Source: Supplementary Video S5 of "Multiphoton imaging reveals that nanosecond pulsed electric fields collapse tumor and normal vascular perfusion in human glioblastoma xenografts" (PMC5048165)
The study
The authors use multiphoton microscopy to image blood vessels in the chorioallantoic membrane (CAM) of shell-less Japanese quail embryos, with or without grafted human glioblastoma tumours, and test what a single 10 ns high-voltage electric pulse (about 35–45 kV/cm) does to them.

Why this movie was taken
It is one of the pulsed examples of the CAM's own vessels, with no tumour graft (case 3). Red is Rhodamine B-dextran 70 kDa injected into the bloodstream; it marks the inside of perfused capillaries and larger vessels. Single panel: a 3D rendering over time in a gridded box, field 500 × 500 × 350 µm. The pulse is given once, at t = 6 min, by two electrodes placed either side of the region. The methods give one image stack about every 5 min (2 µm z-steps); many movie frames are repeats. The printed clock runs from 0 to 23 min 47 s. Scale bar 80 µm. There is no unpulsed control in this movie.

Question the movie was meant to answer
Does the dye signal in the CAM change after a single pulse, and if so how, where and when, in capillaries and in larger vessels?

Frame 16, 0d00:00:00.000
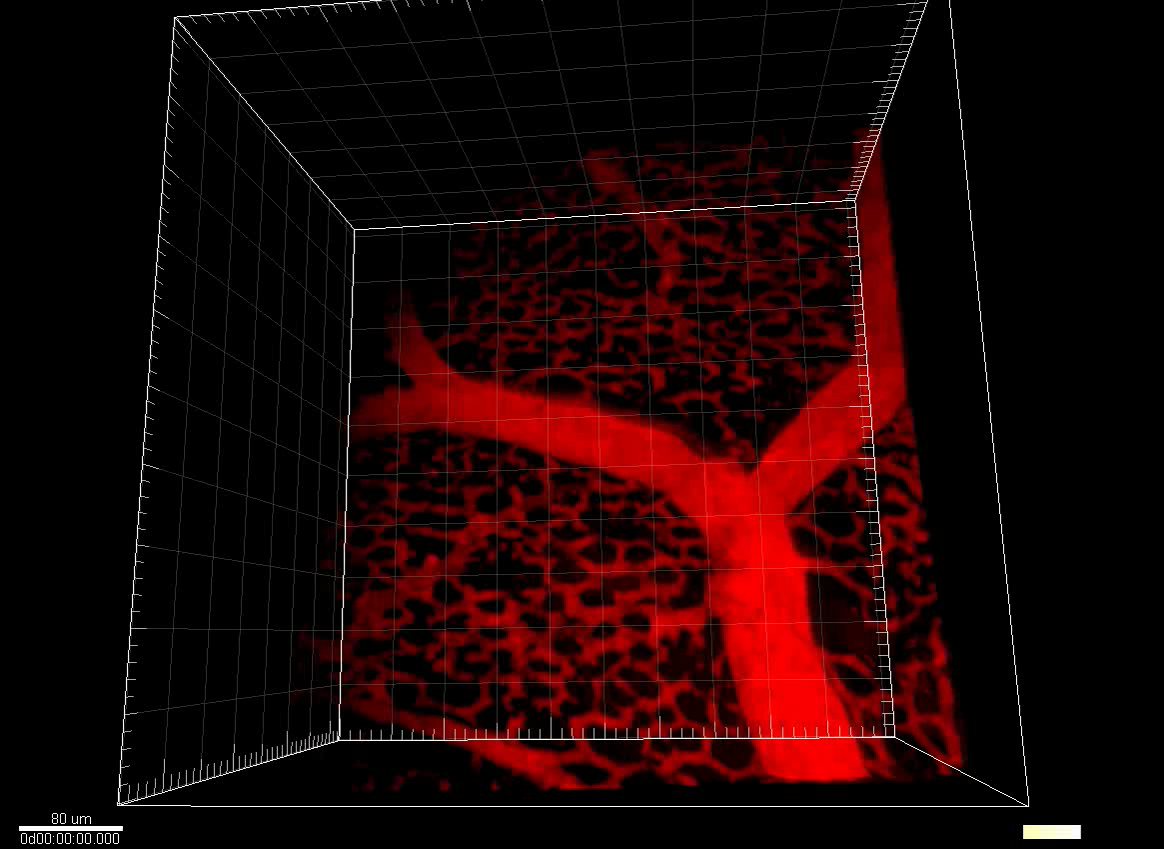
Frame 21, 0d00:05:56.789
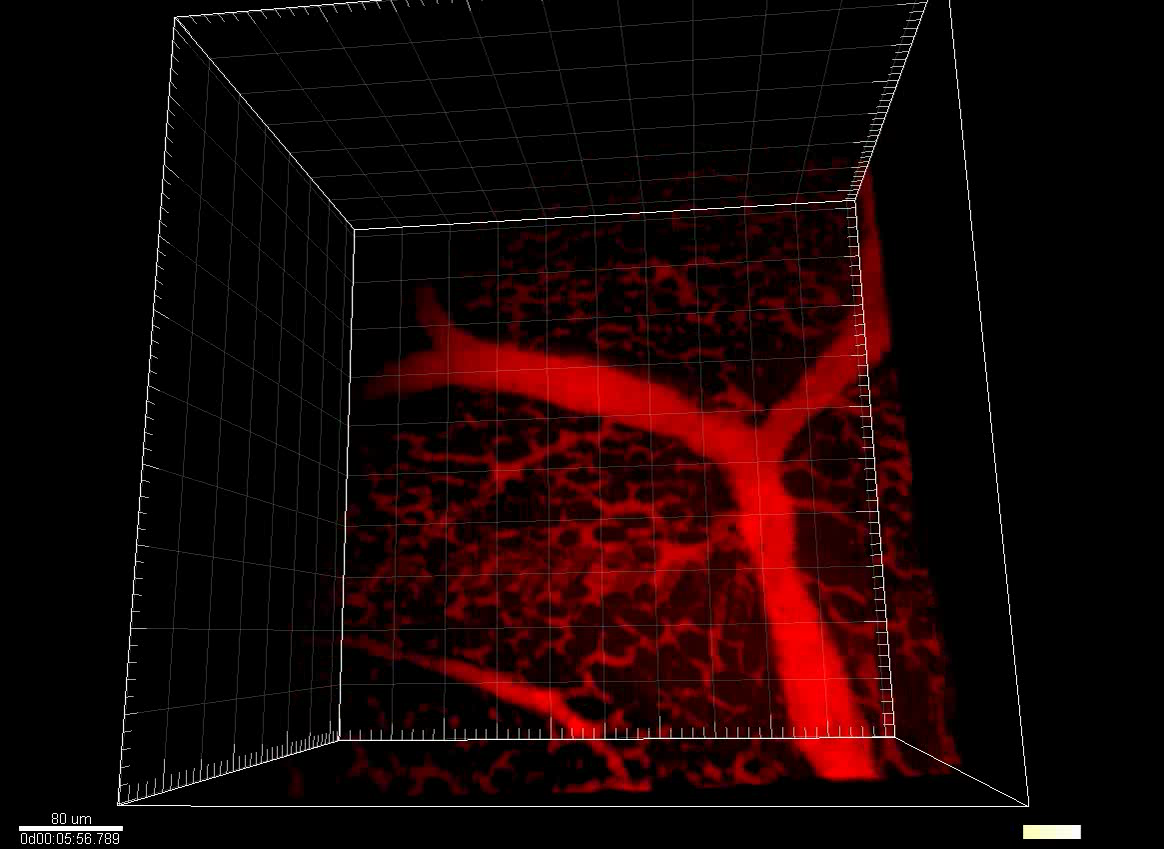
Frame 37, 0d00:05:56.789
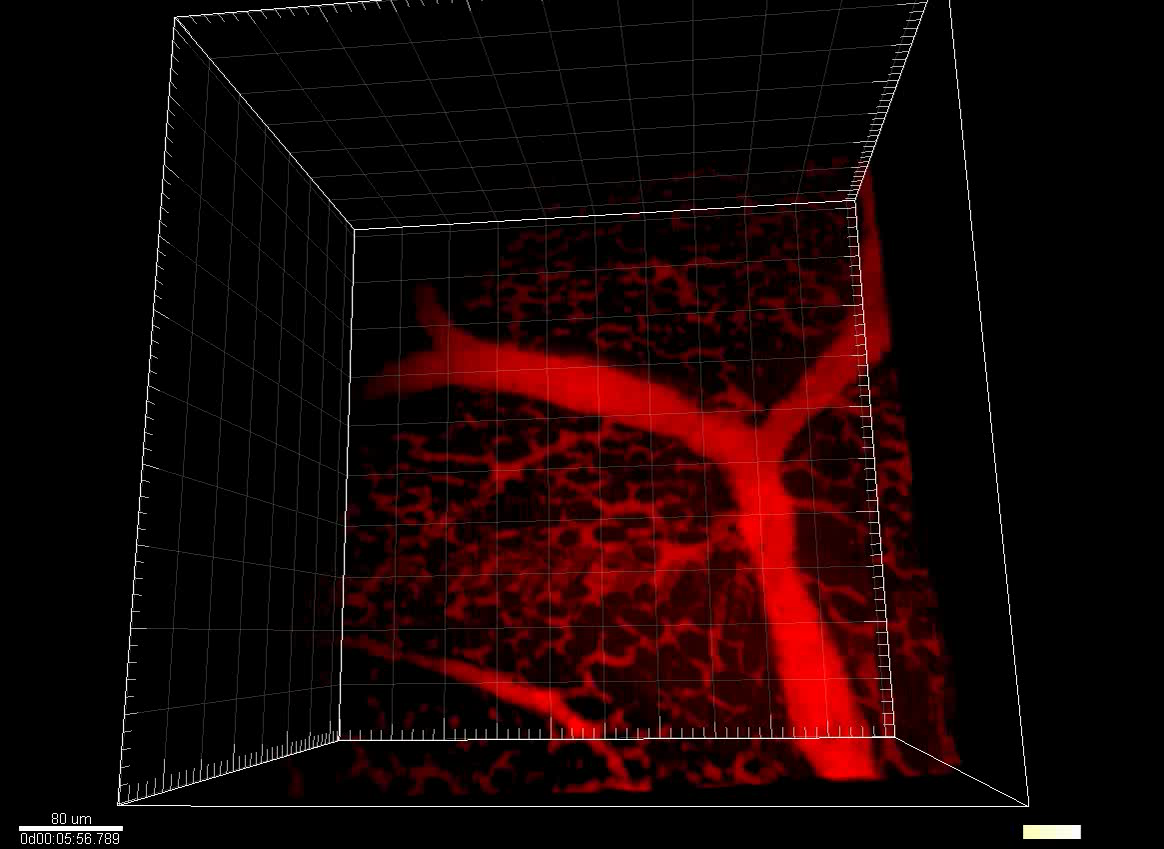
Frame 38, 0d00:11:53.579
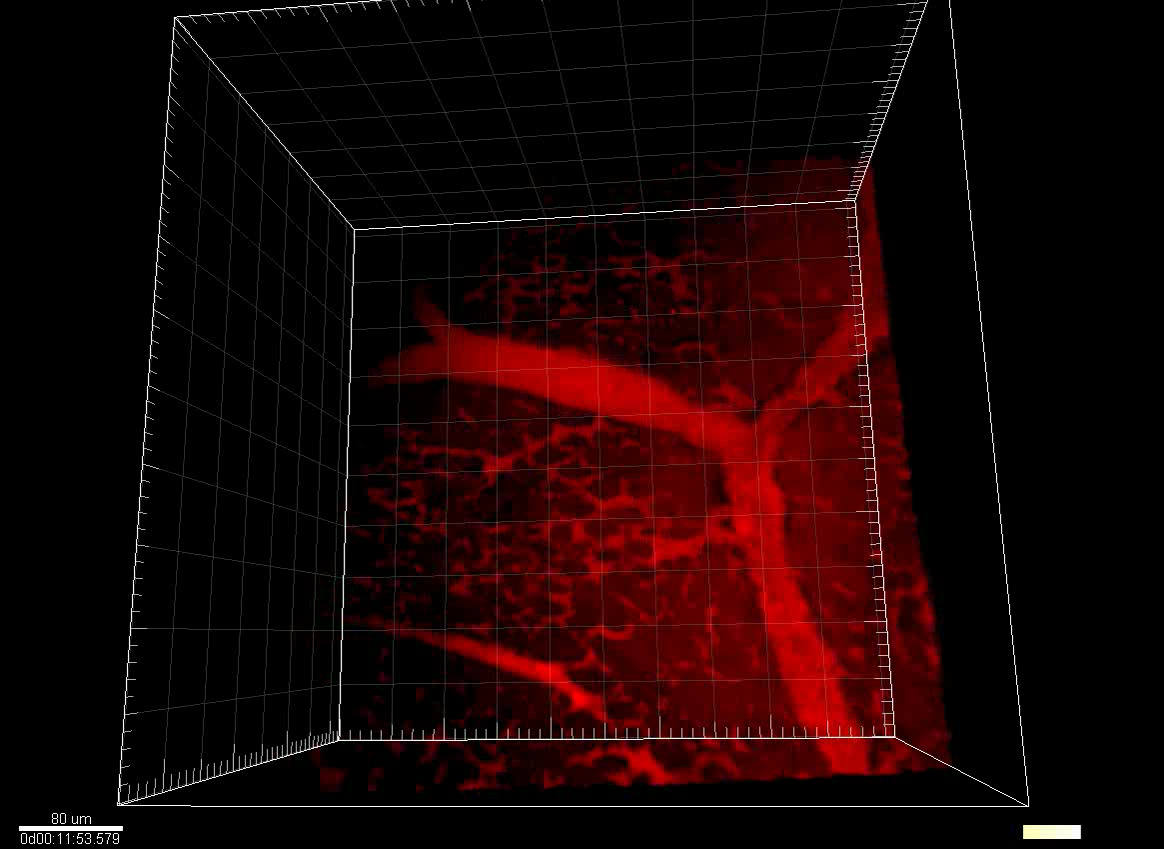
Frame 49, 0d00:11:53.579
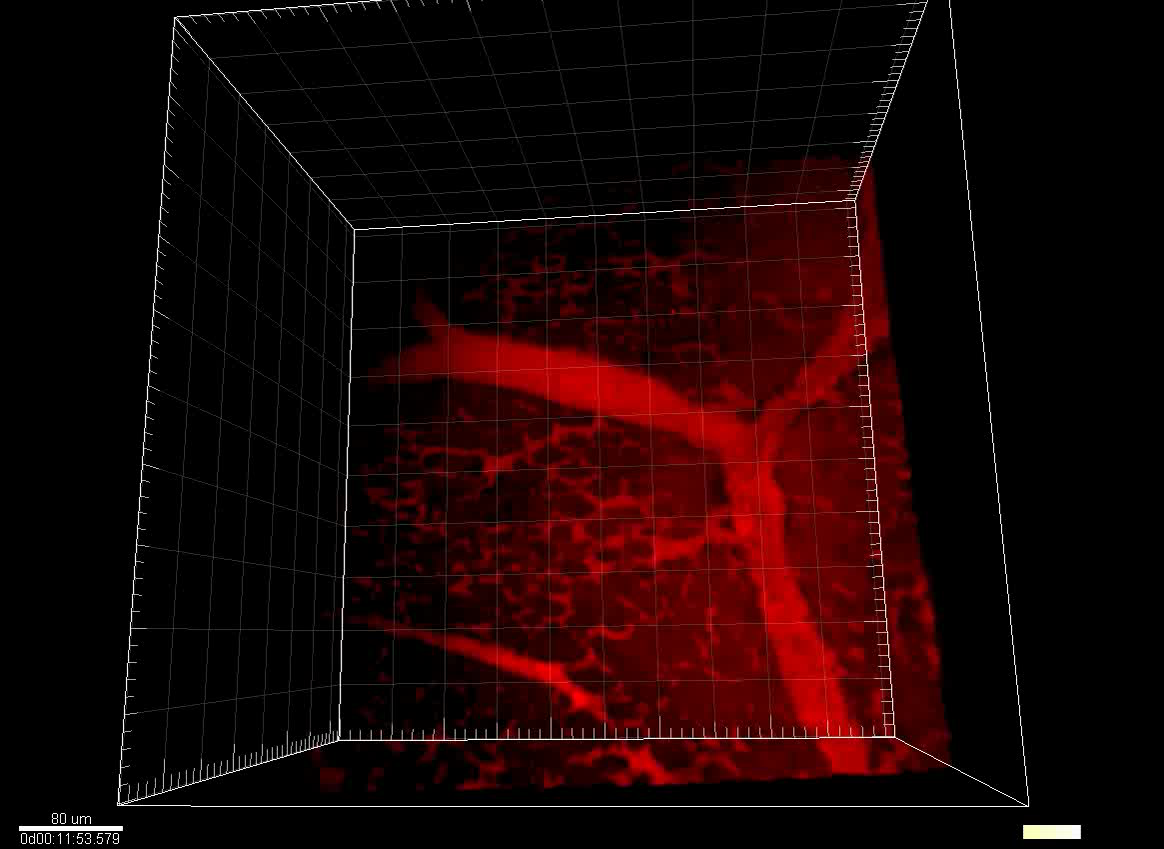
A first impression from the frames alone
Capillary thinning is field-wide while leakage is regional. Seen: at 5 min 57 s the honeycomb is thinner and broken almost everywhere, including far meshes that stay dark at 11 min 54 s. Strong haze at 11 min 54 s is concentrated around the trunk and beyond the right branch. Inference: loss of capillary filling and loss of barrier are probably separate responses with different thresholds or causes. Thinning could follow reduced inflow or endothelial swelling; leakage could follow local field strength. The spatial mismatch adds to the timing argument that thinning is not simply plasma loss through leaks.

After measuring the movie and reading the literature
Capillaries fade everywhere while dye leaks regionally
After one very short electric pulse, the fine blood vessels of a quail embryo membrane lose dye across nearly the whole view, while leaked dye first pools around one large vessel and then spreads outwards; the source paper's own figure already shows this.

Three tests could not be run: no unpulsed time-lapse movie is supplied, and there are no raw stacks, flow speeds or electrode positions. Two results went against the first reader's stronger claim. Haze had already begun near the trunk in the first stack after the pulse, and capillary loss by 12 minutes is related to haze in this movie (rho -0.41, p 0.039; up to -0.84 in hand-placed regions), though haze itself lowers contrast.

The observation itself holds. The movie has five stacks about six minutes apart. By 5:57, capillary mesh contrast had fallen in 23 of 25 capillary-only tiles, to a median 0.66 of its starting value, and by 11:54 in 25 of 25. Two tiles at the left, and one of 14 hand-placed regions, did not fall at first. Most of the left branch kept its brightness, so this is not a general dimming. Capillaries became fainter and more broken; their half-maximum width changed by only about 10%, so loss of filling is firmer than thinning.

Leaked dye is regional at first. At 11:54 the background rise ran from nothing in far left meshes to about 60 grey levels near the trunk. Haze then moved outwards, reaching 300-350 um at 18-24 min. Far meshes are mostly late rather than spared, and clipping to black could hide weak leakage.

Early loss did not follow leakage: rho 0.14, -0.13 and -0.07 for haze at 6, 12 and 18 min. That is no visible link in 25 tiles, not proof of independence. In S3, 20 of 21 tiles fell by 6 min, unevenly. In S7, 26 of 27 fell slightly and then 27 of 27 strongly, one stack before background rose; early loss was not significantly related to haze in either. A regional spreading leak repeats only in S7.

The best explanation, about 65% likely, is field-wide loss of capillary filling plus a limited, spreading leak. The cause (reduced inflow, or endothelial swelling or contraction) and any difference in threshold are untested. The modelled field is fairly even mid-gap.

The paper already shows this. Fig. 5k-o is, by vessel pattern, this sample rotated, with a capillary zone outside the leak outline at 10 min and the outline then expanding. The text says capillaries collapse with or without extravasation. Studies with longer pulses describe constriction, vascular lock and raised permeability, with delayed leakage attributed to constricted feeding vessels. Only the tile-by-tile comparison is added here.

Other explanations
1. Tissue shift, tilt or depth change dims the mesh (10-15% as main cause). For: landmarks move about 10-20 px; 2 of 25 tiles and 1 of 14 regions did not fall. Against: the rest fall; most of the left branch keeps its brightness; the paper's controls are stable.
2. Capillaries fade because plasma leaks out (10-15%). For: loss by 12 min is related to haze in this movie. Against: far meshes without haze had lost as much by 6 min (0.66-0.81); early loss unrelated to haze in 3 of 3 movies; S7 relation at the later stack is opposite (rho 0.69). Leakage elsewhere could still lower pressure in the network.
3. Leakage is field-wide and only looks regional because of black level, depth and time (about 25%, compatible with the main explanation). For: far background is clipped to 0 and mostly fills later; the authors write that leakage appeared to occur throughout the field. Against: far mesh contrast before the pulse is about half the central value, yet haze differs from 0 to 60.
4. Different thresholds or local field strength (10%): untested.

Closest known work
Nearest: PMC5048165 (source, opened): same sample, same capillary loss with or without leakage, same spreading zone. Left as new: only the tile-by-tile lack of relation.
PMC3464392 (passages opened): mouse skin, longer pulses; constriction, 'vascular lock' and permeability rise; transient there.
PMC3608732 (passages opened): constriction with dextran leakage in normal and tumour vessels; vascular lock attributed to arterioles plus oedema; no capillary map in the passages read.
PMC4368817 (passages opened): 70 and 2000 kDa dextran; delayed leakage attributed to afferent constriction; states that skin capillaries do not constrict.
PMC3531359 (abstract opening only): vasoconstriction, then a longer phase with changed endothelium.

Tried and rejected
The first 80-90 px grids mixed large vessels with mesh: there 8 of 27 S3 tiles and 6 of 42 S7 tiles rose at 6 min, many on large vessels; replaced by capillary-only tiles. With the right strip kept and regions shifted, early loss and early haze gave rho 0.66, p 0.018, in the direction opposite to leak-driven loss; it vanished without the strip. Half-maximum width is coarse and fails in haze. S7 mesh partly reappears at 19 min; tissue movement is not excluded. Electrode position not recoverable.

